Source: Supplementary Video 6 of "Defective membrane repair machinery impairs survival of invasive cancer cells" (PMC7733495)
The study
The authors grow MDA-MB-231 cells, an invasive human breast cancer line, on glass coated with collagen I fibrils, film them, and test what annexins A5 and A6 do in these cells. Annexins are proteins that bind membranes when calcium is present; several have been linked to plasma membrane repair in other cell types.

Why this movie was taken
It shows cells in which both annexin A5 and annexin A6 were knocked down with shRNAs delivered by lentivirus, on fibrillar collagen I. A companion movie shows the same kind of cells on gelatin (denatured collagen). This is a single panel of phase-contrast video-microscopy, with no fluorescent marker; brightness reflects cell thickness and shape. The general protocol is one image per minute for 2 h, starting 48 h after seeding, but the timing of this file is not stated separately and no clock is visible in the two frames seen. Stated field width 150 µm; playback 10 frames per second.

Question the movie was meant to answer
How do cells lacking both annexins behave on collagen I over time, in shape, movement and attachment?

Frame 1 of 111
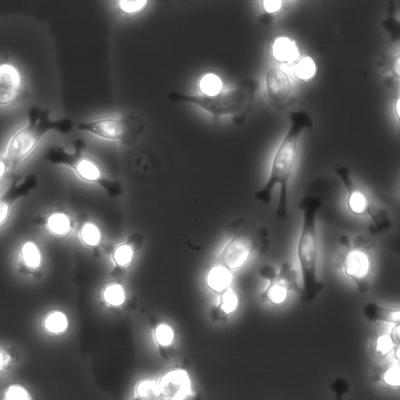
These MDA-MB-231 breast cancer cells crawl on collagen I fibrils by gripping them through integrins, pushing out actin-driven protrusions, pulling with actomyosin and releasing the rear. That pulling also strains the plasma membrane. In other cell types, a tear lets calcium in, and annexins bind the exposed phospholipids near the wound and help close it before the cell loses its contents. Here annexins A5 and A6 are both depleted, so the film probes whether cells can keep their shape, movement and attachment on a fibrous matrix without them.

The population is already mixed. Several cells are polarised and well anchored: their elongated bodies taper into thin, phase-dark arms ending in broad, flat feet, and one near the centre divides into two arms at one end, so it is probably pulling in more than one direction. Many others have drawn into compact, strongly refractile bodies. Some of these still hold the substrate by short dark extensions, which argues against complete detachment, while others show no clear attachment. Rounding alone could mean weak adhesion, incomplete spreading, mitosis, injury or death. A few flat, low-contrast cells show their internal outlines, but one frame cannot tell whether they are thinly spread or damaged, and no membrane rupture can be identified yet.

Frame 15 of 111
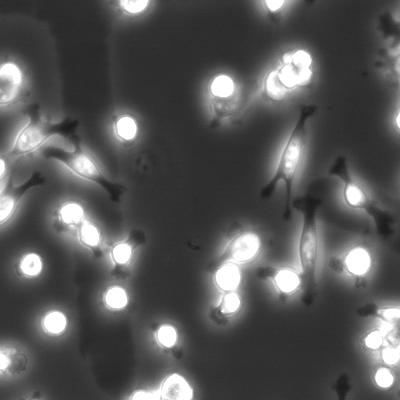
Adhesion and contraction are going out of balance in some cells but not in others. The spindle-shaped cell at upper left pulls in its tapered tail and flat front almost entirely between frames 4 and 5, about a minute if images were taken each minute. It then stays round and highly refractile. Over the same few frames, the long-armed cell beneath a round one at top centre loses its arm and shrinks to a compact, low-contrast body that keeps a small foot. Such abrupt collapse suggests that integrin grips failed while actomyosin kept pulling; mitotic rounding is possible for the spindle cell, but is usually slower. Its lasting brightness argues against an open rupture, which would probably leave a pale, flat ghost; the paler cell under its neighbour is harder to judge, though its foot is still attached.

Depleting both annexins does not abolish attachment: the forked and bipolar cells keep their feet while shifting only slightly, and the bipolar cell at left stretches and flattens its body. The flat oval cell in the upper cluster brightens late, probably by contracting, though overlapping neighbours obscure it.

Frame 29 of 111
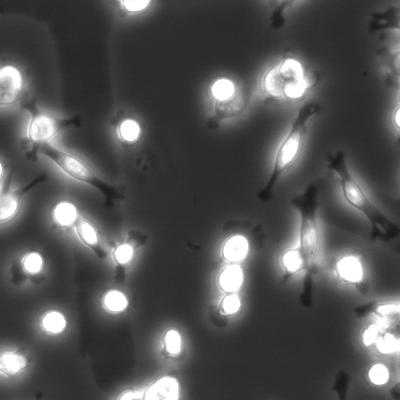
Adhesion is being renegotiated cell by cell, with some grips failing and others forming. The forked cell keeps both lower arms until about frame 24. At frame 25 the inner one is gone, and the body then shortens and thickens into a simple bipolar spindle. Probably the weaker adhesion let go under actomyosin tension, which is ordinary tug-of-war migration and needs no membrane failure. The multi-armed cell at left goes further, rounding its body by frame 20 but staying tethered by thinned arms.

The opposite also happens: the bipolar cell at right lengthens and flattens its rounded body while its lower foot splits, so spreading remains possible. The round cell beside the vertical spindle withdraws its side foot by frame 20, then shifts against its neighbour. Some rounded cells also put out flat, dark protrusions, including the top cell of the central column and one at lower left. Rounding is therefore not always terminal, and these cells retain working actin. No clear pale ghost appears.

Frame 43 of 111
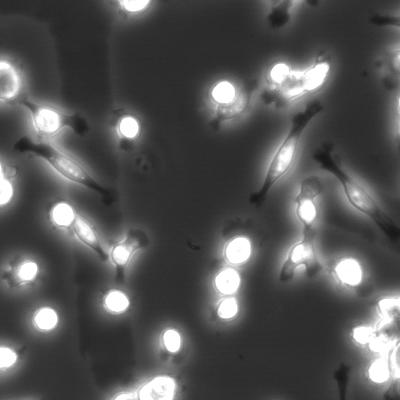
Stored tension is now released in abrupt steps. The vertical spindle holds its long shape through frame 37, then loses its lower arm in a single step. By frame 39 its body has sprung up toward the upper foot as a compact, refractile mass, still joined by a thin strand to the cell below. Actomyosin probably outpulled the lower integrin grip. The remaining foot turns pale and sharply outlined, perhaps a thickening, retracting lamella or a bleb; the bright body gives no sign of emptying. The cell at the left edge likewise rounds at frame 31 and loses its long arm by frame 34.

Other cells gain grip meanwhile. The round cell beside the spindle spreads into two arms, so its rounding was reversible. The three-armed cell at left keeps one thin arm and enlarges its right foot, resolving toward two poles. In the upper cluster, one cell elongates outward after a pale protrusion appears. The central spindle stays anchored at both ends, so collapse remains cell-specific.

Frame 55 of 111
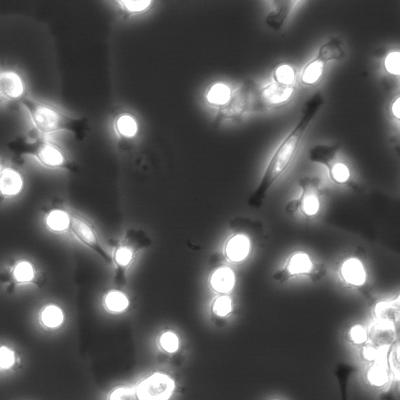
The two remaining long cells at the flanks lose their rear grips, and the failure has a slow phase and a fast one. The right bipolar cell's lower arm thins to a thread by frame 47 and holds through frame 54; by frame 55 the body has recoiled into a bright ball beside its broad upper foot. The left bipolar cell also thins its arm, then shortens in the same single step. Round, loosely held cells do not shift together at that moment, so a bulk flow is unlikely to have torn both; coincidence is the simpler guess. Each body moves toward the foot that holds, so this looks like tail retraction under actomyosin tension, with integrins at the wider foot sharing the load. Ordinary migration does this too, though the rounding is extreme.

The cell that collapsed earlier regrips: its pale foot becomes flat and dark again, and a side protrusion appears by frame 53, which argues that the pale foot was not lasting damage. Its lower neighbour separates, draws in its legs and rounds, keeping small side contacts. In the upper cluster, one cell pulls free behind a pale, flaring protrusion. The central spindle stays anchored at both ends, and no cell clearly empties.

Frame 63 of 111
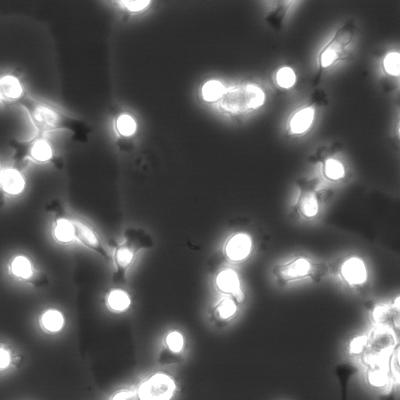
The central spindle, the last long, doubly anchored cell away from the edges, now gives way too. It stays about five round-cell diameters long through frame 61. By frame 62 its lower arm has shrunk to a short tail, and the body has sprung toward the upper foot as a thick, refractile mass; by frame 63 the tail is almost gone. With no slow thinning beforehand, this looks like sudden failure of the lower integrin grip under stored actomyosin tension. The body brightens rather than pales, so nothing suggests open rupture, although phase contrast cannot exclude a small, resealed tear.

The holding foot can also fail later: the right-hand cell that recoiled earlier loses most of its broad foot between frames 56 and 58, keeping ragged remnants.

Motility persists elsewhere. The cell leaving the upper cluster elongates outward, trailing a thin tail, and the armed cell at lower right flattens and lengthens. Respreading continues, but long, two-ended adhesion is proving short-lived.

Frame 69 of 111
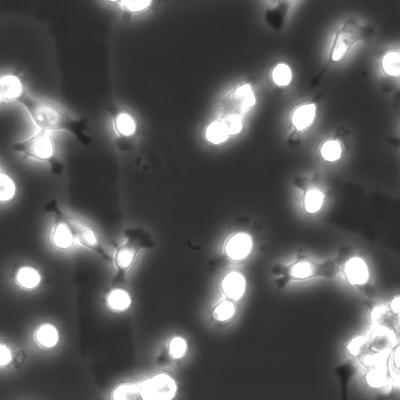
Attachment is now weak enough that some cells hold each other better than the collagen. In the upper cluster, within a single frame step (63 to 64), a group of three swings about its upper end by about one cell diameter: a round cell, the paler cell that had lain beneath it, and an oval one. The middle cell, until then low in contrast under its neighbour, now appears as a separate, brighter body. That is faster than crawling, so a grip probably failed and released tension. Fluid drift is less likely, because other rounded cells hardly move in that step; cell-cell contact persists.

In the right-hand column, the upper cell keeps its ragged feet until about frame 66, then draws most of them in, rounding and shifting away from its lower neighbour by frame 69. That neighbour loses its side foot but keeps an upper one.

The lens-shaped cell above them swaps ends: its upper foot shrinks by frame 66 while a lower foot grows, so it can still build new protrusions. The horizontal cell at lower right also spreads dark feet at both ends, and the migrating upper-right cell broadens its front over a thin tail. The rounded bodies stay bright, with no sign of emptying.

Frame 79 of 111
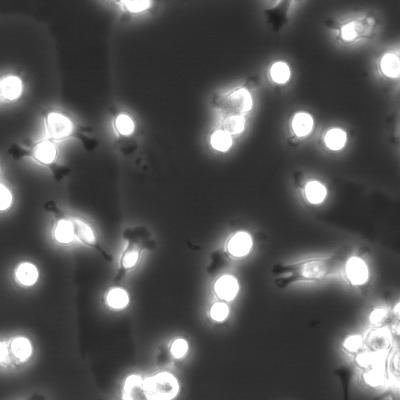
Contraction again beats adhesion in several cells, and now it takes two that had looked well spread. The flat, multi-armed cell at upper left keeps its broad body and its arm toward the edge neighbour through frame 76. By frame 77 that arm is gone and the body is thick and refractile, still holding its foot on the far side, so stored actomyosin tension probably released when one grip failed. The upper-right migrating cell loses its long tail between frames 74 and 76. Its body advances into the front, as in ordinary rear release, but then turns compact instead of re-extending, behind a pale front lobe. The lens-shaped cell loses most of its new lower foot by about frame 75, so that grip was short-lived.

Spreading still works elsewhere: the horizontal cell at lower right flattens gradually while holding two distinct feet, which favours spreading over emptying. One rounded cell at left extends brief protrusions that do not last. Another, at lower left, moves about one and a half cell diameters between frames 67 and 73 to its edge neighbour, without an obvious leading foot of its own. The neighbour had first put out a ragged protrusion toward it, so that contact may have pulled it in.

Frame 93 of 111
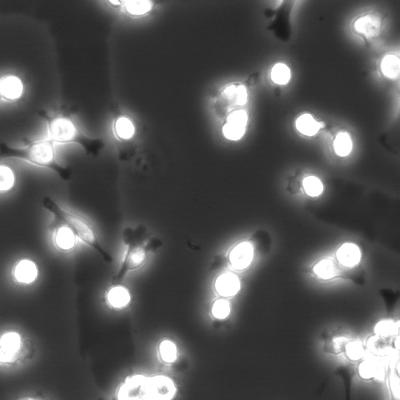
Spreading and recoil remain coupled: the cell that had flattened longest is now the one that snaps back. The horizontal cell at lower right stays thin and nearly four round-cell diameters long, even strengthening its right foot, through frame 92. At frame 93 both left feet have gone and its body is a thick, refractile mass beside that right foot. Actomyosin tension probably broke the left integrin grips together; the bright body argues against gross emptying, though not against a small tear.

The top cell of the central column reverses polarity more gradually. From frame 88 it builds a broad upper-right foot while the old lower-left one shrinks, and its body tilts toward the new foot.

At left, the cell behind a round neighbour lengthens its upper arm into a full spindle, and the lower cell of the pair above extends an arm to the edge. One upper-right round cell changes outline repeatedly, then pushes a small bright knob toward its neighbour, possibly a bleb. Working protrusion thus persists, but grip remains unreliable.

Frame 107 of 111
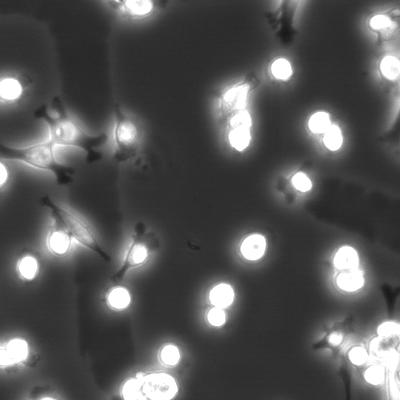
The same population is now losing and gaining grip in different cells. The top cell of the central column withdraws the upper-right foot it had just built: the foot holds through frame 98, fades by frame 100 and is almost gone by frame 102. The cell rounds and separates from its lower neighbour, so its polarity reversal did not mature into lasting adhesion. The recoiled cell at lower right likewise loses its last foot by about frame 100 and rounds against its neighbour, so one failed grip is followed by another. Both bodies stay bright, without gross emptying.

At left, the paired cells flatten while the upper one extends new footed arms. The round cell beside them, which already had a small foot at each end, flattens its body between them from about frame 100. A small cell at the edge of the lower-right cluster also spreads and puts out several arms. The dimming bodies probably reflect spreading, since extended arms accompany it; actin assembly and integrin attachment evidently still work. The two upper-right round cells meet and stay together, though the earlier knob's role is unclear.

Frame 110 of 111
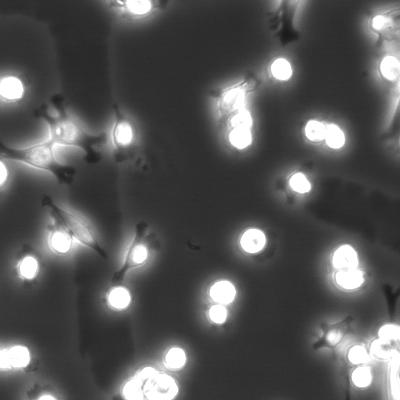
The cells are still trading grip for contraction as the film ends, and new spreading remains easily reversed. The left-hand cell that had just flattened between its two feet contracts again: its body turns compact and more refractile by frames 109 to 110, while both thin feet stay in place. Its grips therefore have not failed; actomyosin tension probably rose enough to draw the body up between them.

The small cell at lower right remains spread over several arms, with little change in these last frames. The isolated round cell near the centre shows a faint, thin fringe on one side only at frame 110, perhaps a first lamella. The paired upper-right cells swing about each other by roughly 30 degrees in three frames without separating, so their mutual contact outlasts any firm hold on the collagen.

Across this film, cells depleted of both annexins attach and protrude, but many fail to keep long, two-ended adhesion. No cell shows clear rupture; without matched controls or a leakage marker, defective repair remains an inference.

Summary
MDA-MB-231 cells crawl by gripping collagen through integrins, extending actin-driven protrusions and pulling with actomyosin. The same pulling can strain the plasma membrane, which annexins help reseal in other cell types: A5 forms arrays around the wound and A6 gathers in a repair cap in muscle (PMC7226303).

These cells, depleted of annexins A5 and A6, began as a mix of long, anchored cells and many round, refractile ones. One image per minute would make the 110 usable images span about 109 minutes. Long cells then recoiled one after another, most within one or two frames: the upper-left spindle (frames 4-5), the vertical spindle (37-39), two flank cells together (54-55), the central spindle (61-62), a flat multi-armed cell (76-77) and a late-spreading cell (92-93). Each probably lost a grip under tension. Remaining feet sometimes failed later (56-58, by 100).

Other cells regripped, and by frame 110 a left-hand pair had flattened with broad feet while a neighbouring spindle held its shape. Protrusion and attachment thus continued, but long, two-ended adhesion was often short-lived.

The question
The movie answers partly. On collagen I, many doubly depleted cells are round from frame 1 and stay so. Elongated cells often snap into compact bodies, move only short distances and keep few or unstable feet. (The stated field width would make round cells only about 9 µm across, so distances here are in cell diameters.) Attachment is not abolished: frames 43, 93 and 110 show anchored spindles and renewed spreading. No cell visibly empties, so the film does not show membrane rupture or death, although a small or resealed tear would be invisible here. In the paper's film of MDA-MB-231 cells on collagen with no knockdown mentioned (Supplementary Video 1), more cells are spread or elongated, but long cells also snap round. The depleted cells on gelatin (Supplementary Video 7) include many compact cells and similar recoils. Recoil itself is therefore not specific to depletion or collagen; these films differ in magnification and perhaps timing, so they are not matched controls. Defective repair needs a leakage marker.

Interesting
First, recoil often follows a fixed pattern: one foot fails, the body springs to the other, and that foot may fail later (frames 61-69, 92-100). In Supplementary Video 1 two recoiled cells respread within about 15 frames, whereas the vertical and central spindles and the right flank cell here stayed compact to the end, about 50 to 70 frames; the left flank cell did respread. Slow recovery, rather than recoil, may be what depletion changes; this is a guess until intervals are matched. Imaging paxillin, calcium and a membrane-impermeant dye together, with a scrambled-shRNA control, would show whether a tear delays respreading.

Second, some round cells stay bright throughout, such as one at lower left that never moves more than a third of its diameter. Mitosis is unlikely, since it does not divide. It could be alive but unable to spread, or dying with an intact membrane; I am unsure. Viability and caspase dyes, then gentle washing, would separate these.

Third, round groups swing or travel together (frames 63-64, 107-110). Cell contacts or membrane tethers may outlast matrix grip. Bulk drift looks unlikely at frames 63-64, since other round cells hardly move. Controlled flow and tether imaging would test this.

